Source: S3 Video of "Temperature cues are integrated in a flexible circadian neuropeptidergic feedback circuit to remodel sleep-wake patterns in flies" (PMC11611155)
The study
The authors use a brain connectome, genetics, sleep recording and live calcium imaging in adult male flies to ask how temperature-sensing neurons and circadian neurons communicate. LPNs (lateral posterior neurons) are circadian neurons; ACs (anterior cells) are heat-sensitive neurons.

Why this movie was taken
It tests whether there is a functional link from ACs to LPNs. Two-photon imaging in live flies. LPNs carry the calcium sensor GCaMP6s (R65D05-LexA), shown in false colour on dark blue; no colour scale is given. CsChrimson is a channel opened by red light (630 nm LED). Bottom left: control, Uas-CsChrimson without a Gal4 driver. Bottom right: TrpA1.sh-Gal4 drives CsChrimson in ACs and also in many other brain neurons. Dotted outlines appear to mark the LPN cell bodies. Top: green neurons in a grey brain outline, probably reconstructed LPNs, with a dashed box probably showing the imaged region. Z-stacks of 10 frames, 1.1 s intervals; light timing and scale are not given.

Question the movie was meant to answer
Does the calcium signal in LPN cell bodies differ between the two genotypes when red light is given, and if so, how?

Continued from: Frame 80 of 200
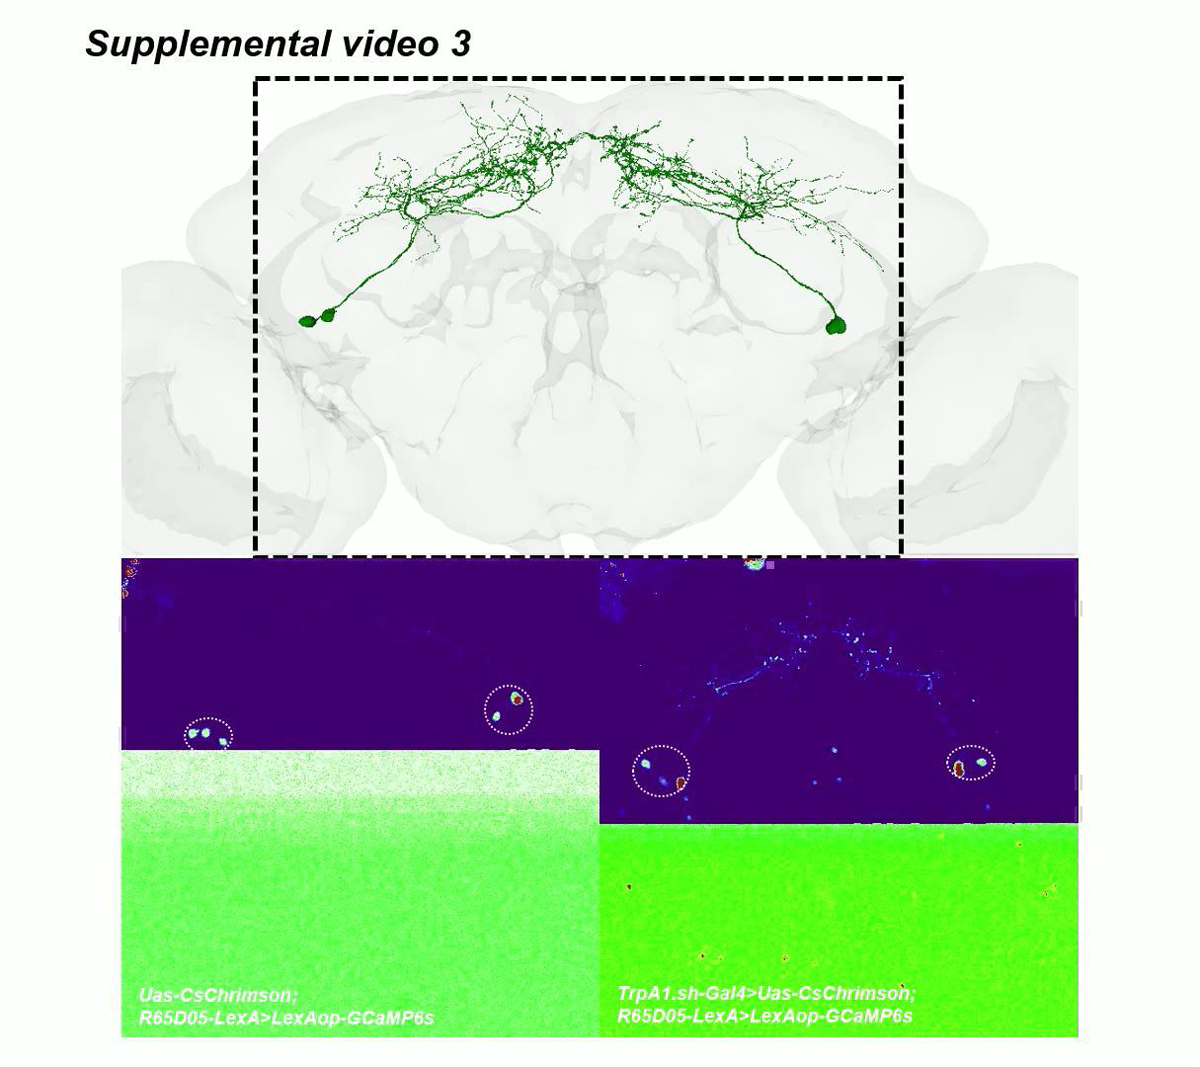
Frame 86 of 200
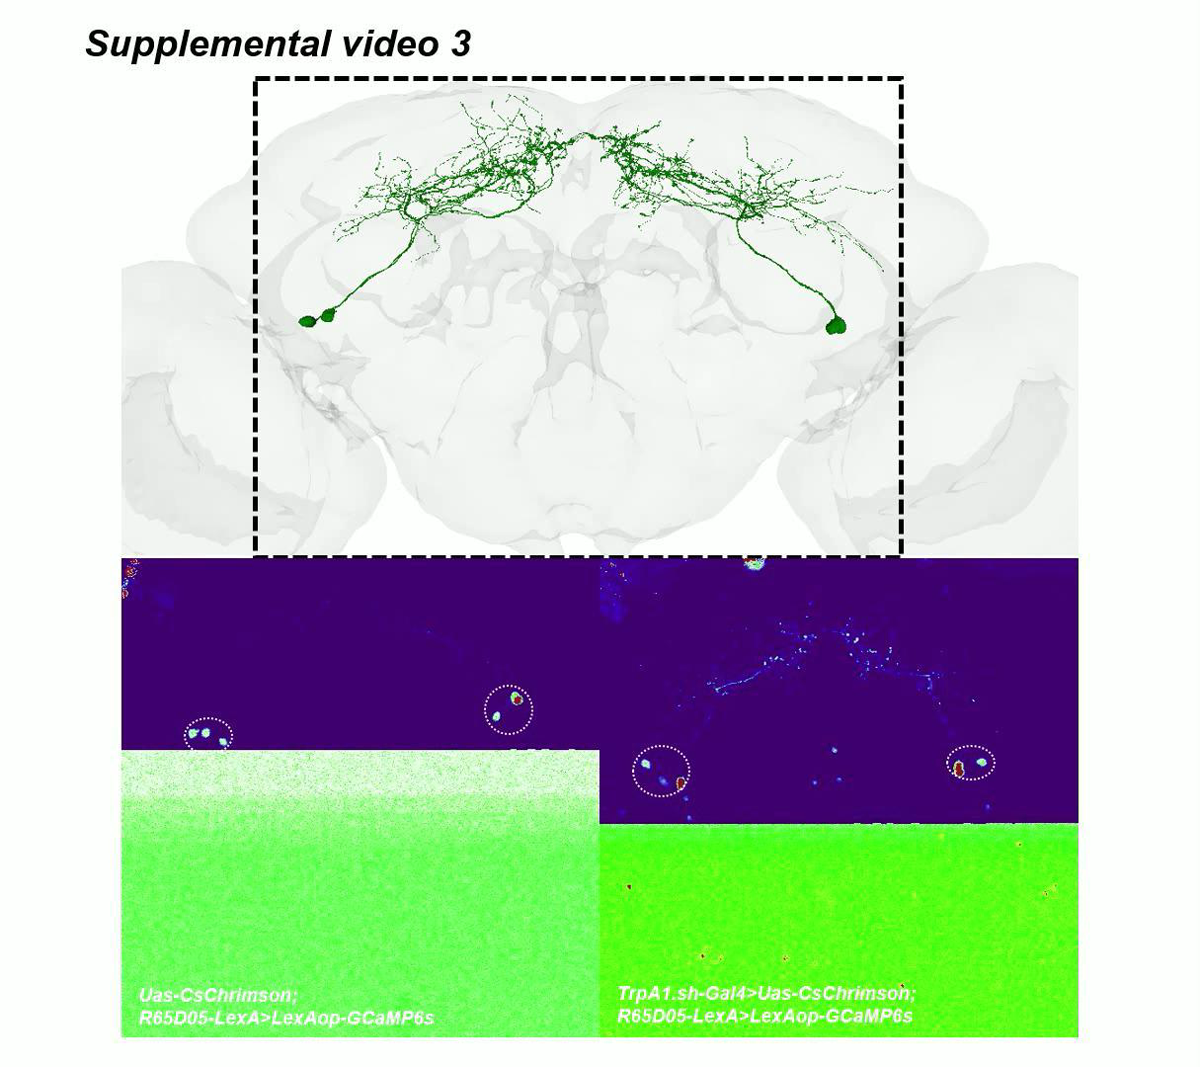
LPN calcium again cannot be followed over these six frames, because both flies still show the image that appeared at frame 80. In the driver fly, the dim middle cell of the three-cell cluster, the intermediate signal of its outer neighbour and of the weaker cell opposite, and the bright points of the dorsal arbor are the same measurement shown for longer. The two strongest cells remain near the display ceiling, where small changes would be hidden in any case. The control LPNs and the edges of the LED bands are equally fixed.

This is therefore not a longer plateau. It adds no evidence on whether the TrpA1.sh drive is holding or adapting, and elapsed time has to be counted in recorded images, about one for every ten movie frames. Eight such images have been shown up to frame 80 after the first, and the LED has been visible in four. The rise in the driver fly near frame 50, much larger than the small step in the control, remains the main evidence for excitation.

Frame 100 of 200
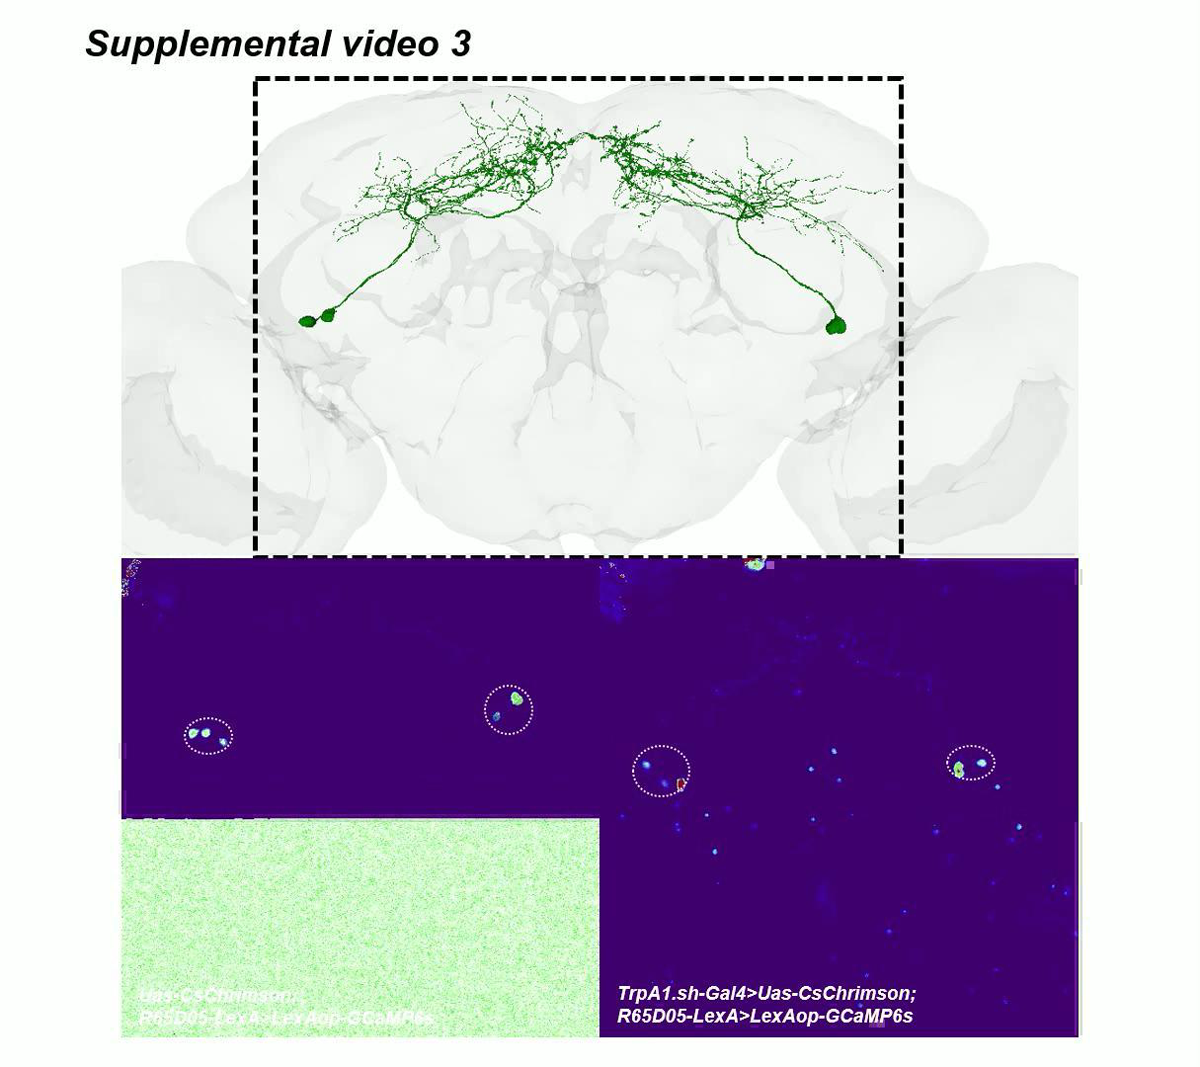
LPNs in the driver fly are losing calcium, most clearly in their dorsal arbor, and the LED band has gone from that fly's image. The arbor was still well defined at frame 91 but has almost faded out by frame 100. The outer cell of the three-cell cluster dims, and the stronger cell opposite drops off the display ceiling. The weaker cell opposite stays distinct, and the innermost cell remains bright.

The light has probably ended or paused, so CsChrimson closes, TrpA1.sh drive falls and LPNs clear calcium. Thin neurites usually clear it faster than cell bodies, which could explain the arbor's larger loss. Its bright points were present even before the rise, so a rebound below baseline, bleaching or a focus shift is also possible. Small spots near the midline keep their signal, arguing against general dimming.

The control's three-cell cluster holds steady, but both LPNs opposite dim while its LED band persists, so not all of the decline can be assigned to driver activity.

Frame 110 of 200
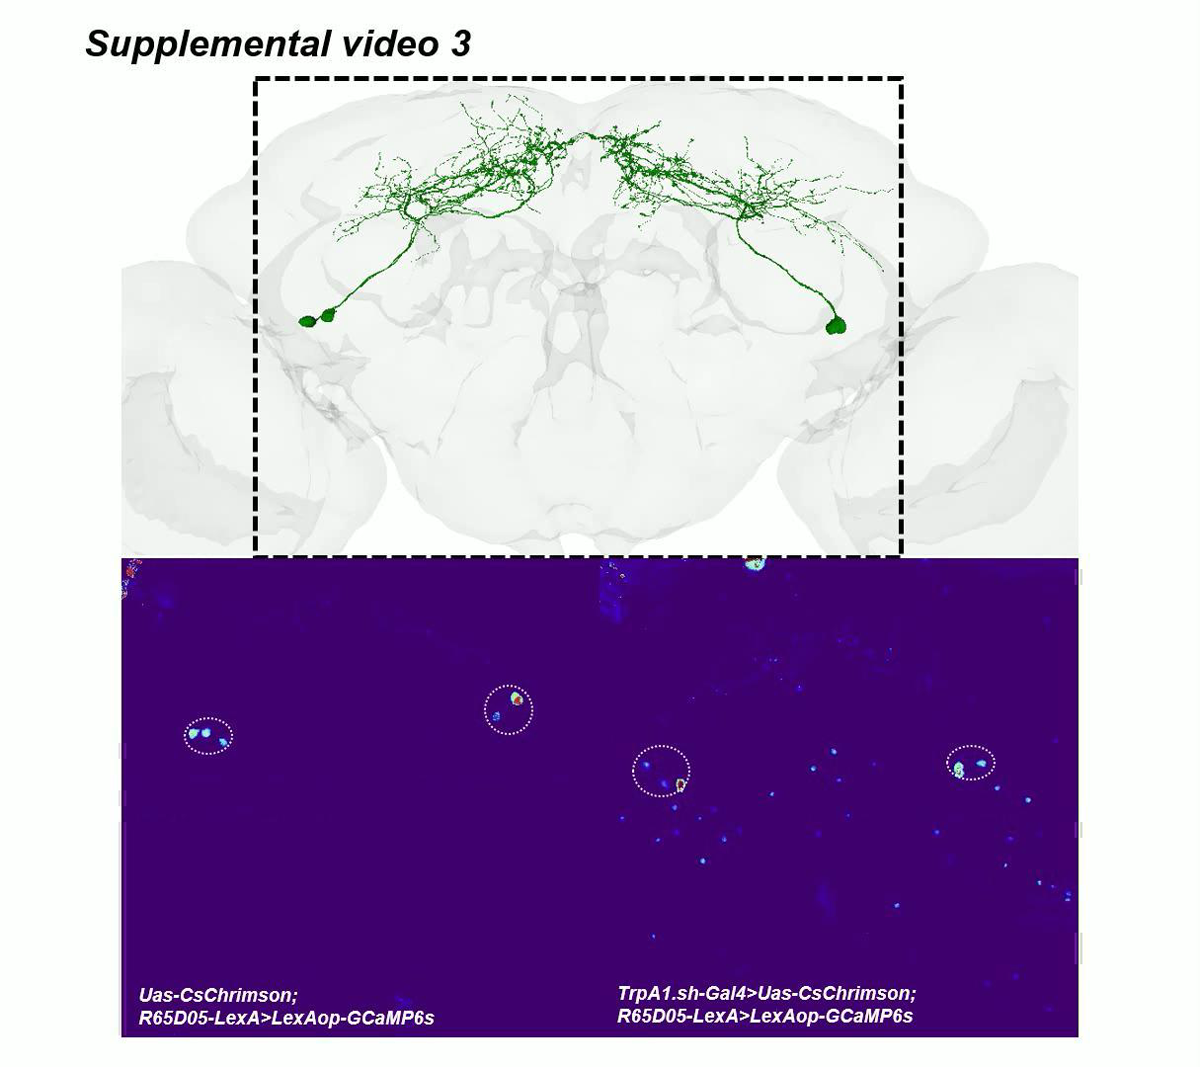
The driver-fly LPNs go on losing calcium, now mainly in their cell bodies, as expected if the drive from TrpA1.sh neurons has ended. The outer cell of the three-cell cluster fades to nearly the level of its dim middle neighbour. Both cells opposite also weaken, and the innermost cell of the cluster, though still bright, is less saturated. The dorsal arbor stays faint, with a few bright points. Somata following the arbor fits slower calcium clearance in larger compartments.

The LED band has now left the control too, so both flies are probably in the dark. The control's three-cell cluster dims as the band goes, most clearly in two of its cells, and the weaker LPN opposite loses a little more. Its slight gain under light thus reverses with the light, as stray light or a small effect of red light would predict, and part of the driver fly's fall may share this cause. The control's brightest LPN instead climbs back to the display ceiling, so its swings do not track the light and look spontaneous.

A focus shift or bleaching could still add to the driver-fly decline: some small spots outside the LPNs have appeared or vanished, so they are a weaker reference for stability than I suggested at frame 100.

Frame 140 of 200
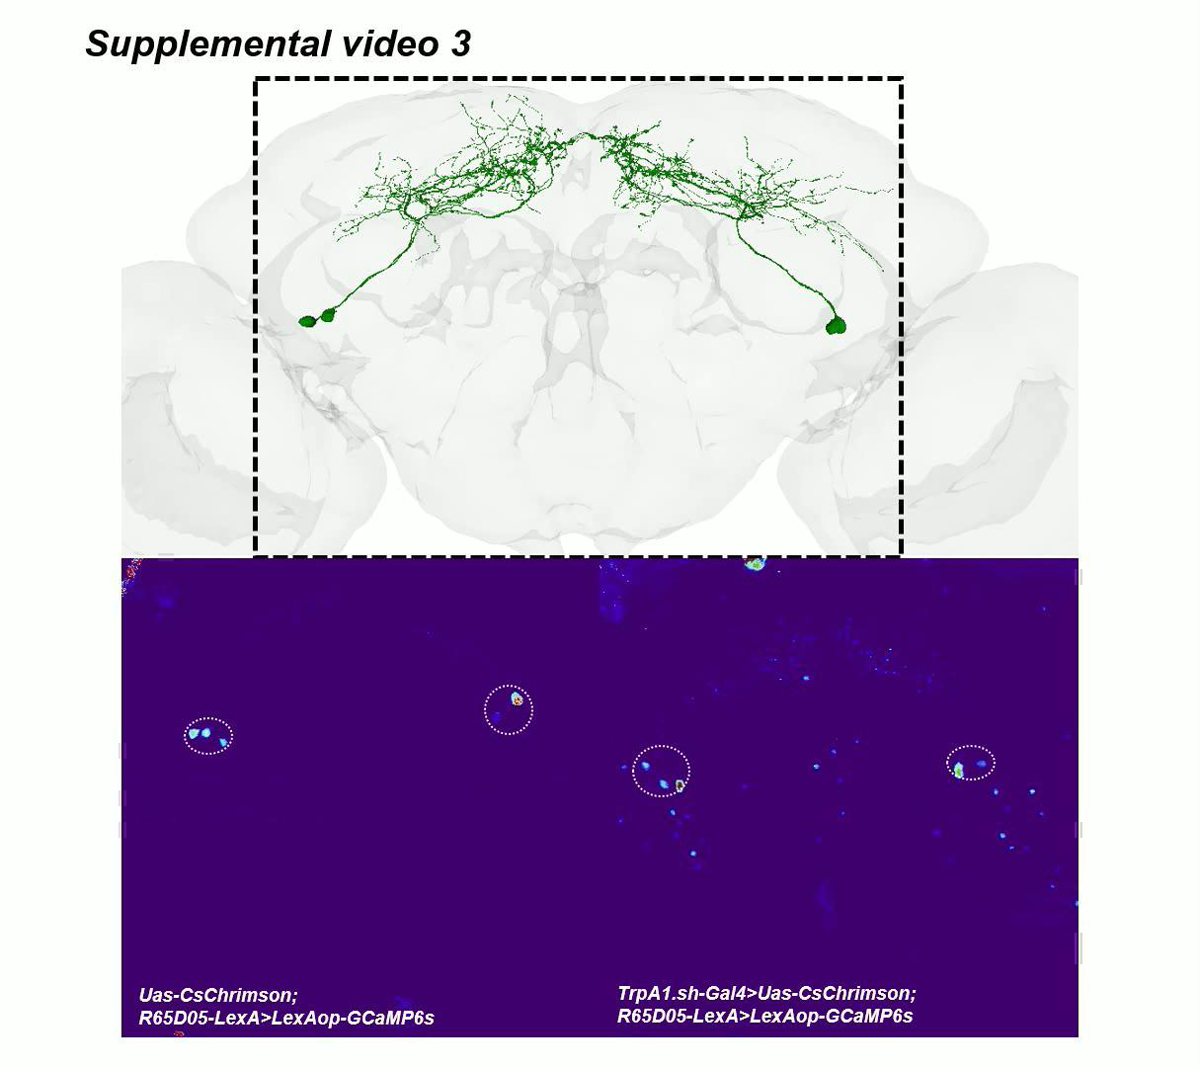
The driver-fly LPNs have stopped losing calcium together and now change independently, as expected if no shared TrpA1.sh drive is acting on them. In the three-cell cluster, the outer cell falls further by frame 120 and then recovers by frame 140, while its middle neighbour brightens from frame 130. The weaker cell opposite keeps fading, and the two strongest cells stay bright. This mixed pattern contrasts with the joint rise near frame 50, and no LED band is visible, so it probably reflects each cell's own activity and inputs, or slight focus shifts.

The dorsal arbor partly regains its signal from frame 120 without visible light. Its near-disappearance at frame 100 was therefore probably a transient dip or a focus change, which weakens my earlier reading that thin neurites simply cleared calcium before the somata.

Control LPNs hold steady except the weaker cell beside the brightest one, which fades almost completely, showing that a single LPN can drift this much without the driver.

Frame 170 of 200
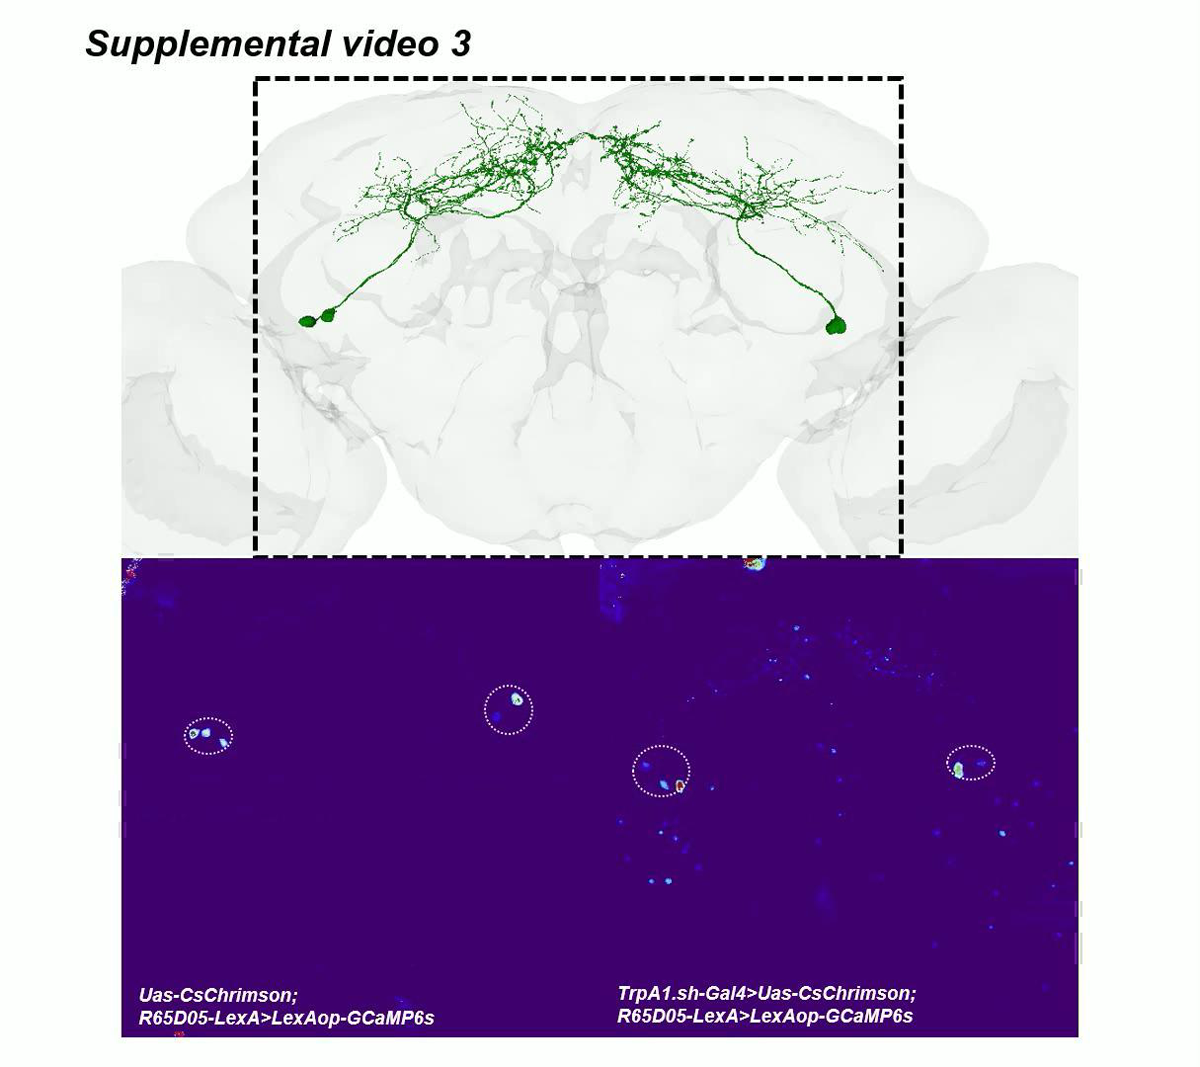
The driver-fly LPNs are settling into a low, uneven state, which suggests the excitation from TrpA1.sh neurons was reversible. They do not simply return to the state before the joint rise: the dim cells are again weak, but the dorsal arbor covers about a third of its pre-light extent and the strongest cell opposite stays below the display ceiling it held then. Bleaching or the brain's earlier shift could explain part of this shortfall. The outer cell of the three-cell cluster drops again by frame 150 and stays faint, so the recovery I reported at frame 140 was only brief. The weaker cell opposite also stays barely detectable. Meanwhile the middle cell holds its signal and the innermost cell strengthens, so neither uniform bleaching nor shared inhibition accounts for all of it. Individual firing, or small focus shifts, probably explains the differences.

The dorsal arbor keeps its scattered bright points without visible LED light, so part of its signal is independent of the stimulus.

In the control, the brightest LPN falls off the display ceiling by frame 150, its neighbour stays nearly invisible, and the three-cell cluster brightens slightly. Single-cell changes of this size therefore need no CsChrimson drive; the large joint rise near frame 50 stands out.

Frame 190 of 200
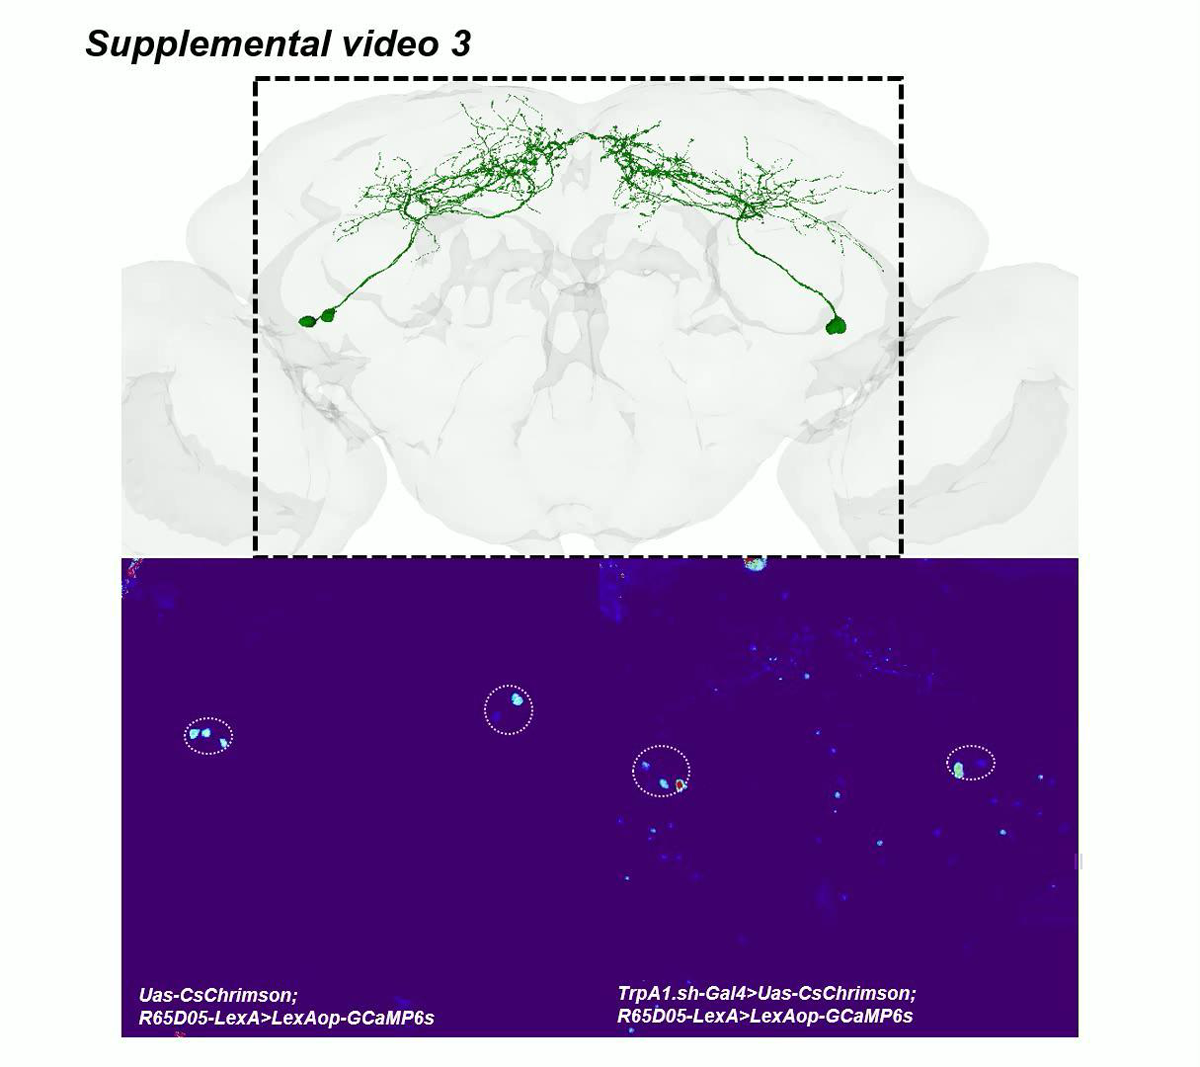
LPNs in the driver fly stay in their low, uneven state, with no second joint rise and no visible LED band, as expected without renewed drive from TrpA1.sh neurons. The outer cell of the three-cell cluster regains a little signal by frame 190, while the weaker cell opposite becomes even fainter. The middle cell, the two strongest cells and the scattered points of the dorsal arbor change little. Opposite small drifts in two weak cells again suggest individual activity or slight focus changes.

In the control, the three-cell cluster loses some of its earlier slight gain by frame 180, while the brightest LPN holds or gains a little; that brightest cell then falls at frame 190 to its lowest level so far. The two hemispheres do not dim in step, so the brightest cell's fall is probably its own fluctuation, although a local focus change could look the same.

The late frames thus support a reversible excitation of LPNs. With one fly per genotype, a small light-linked step in the control and a broad driver, they cannot give its full size or assign it to ACs specifically.

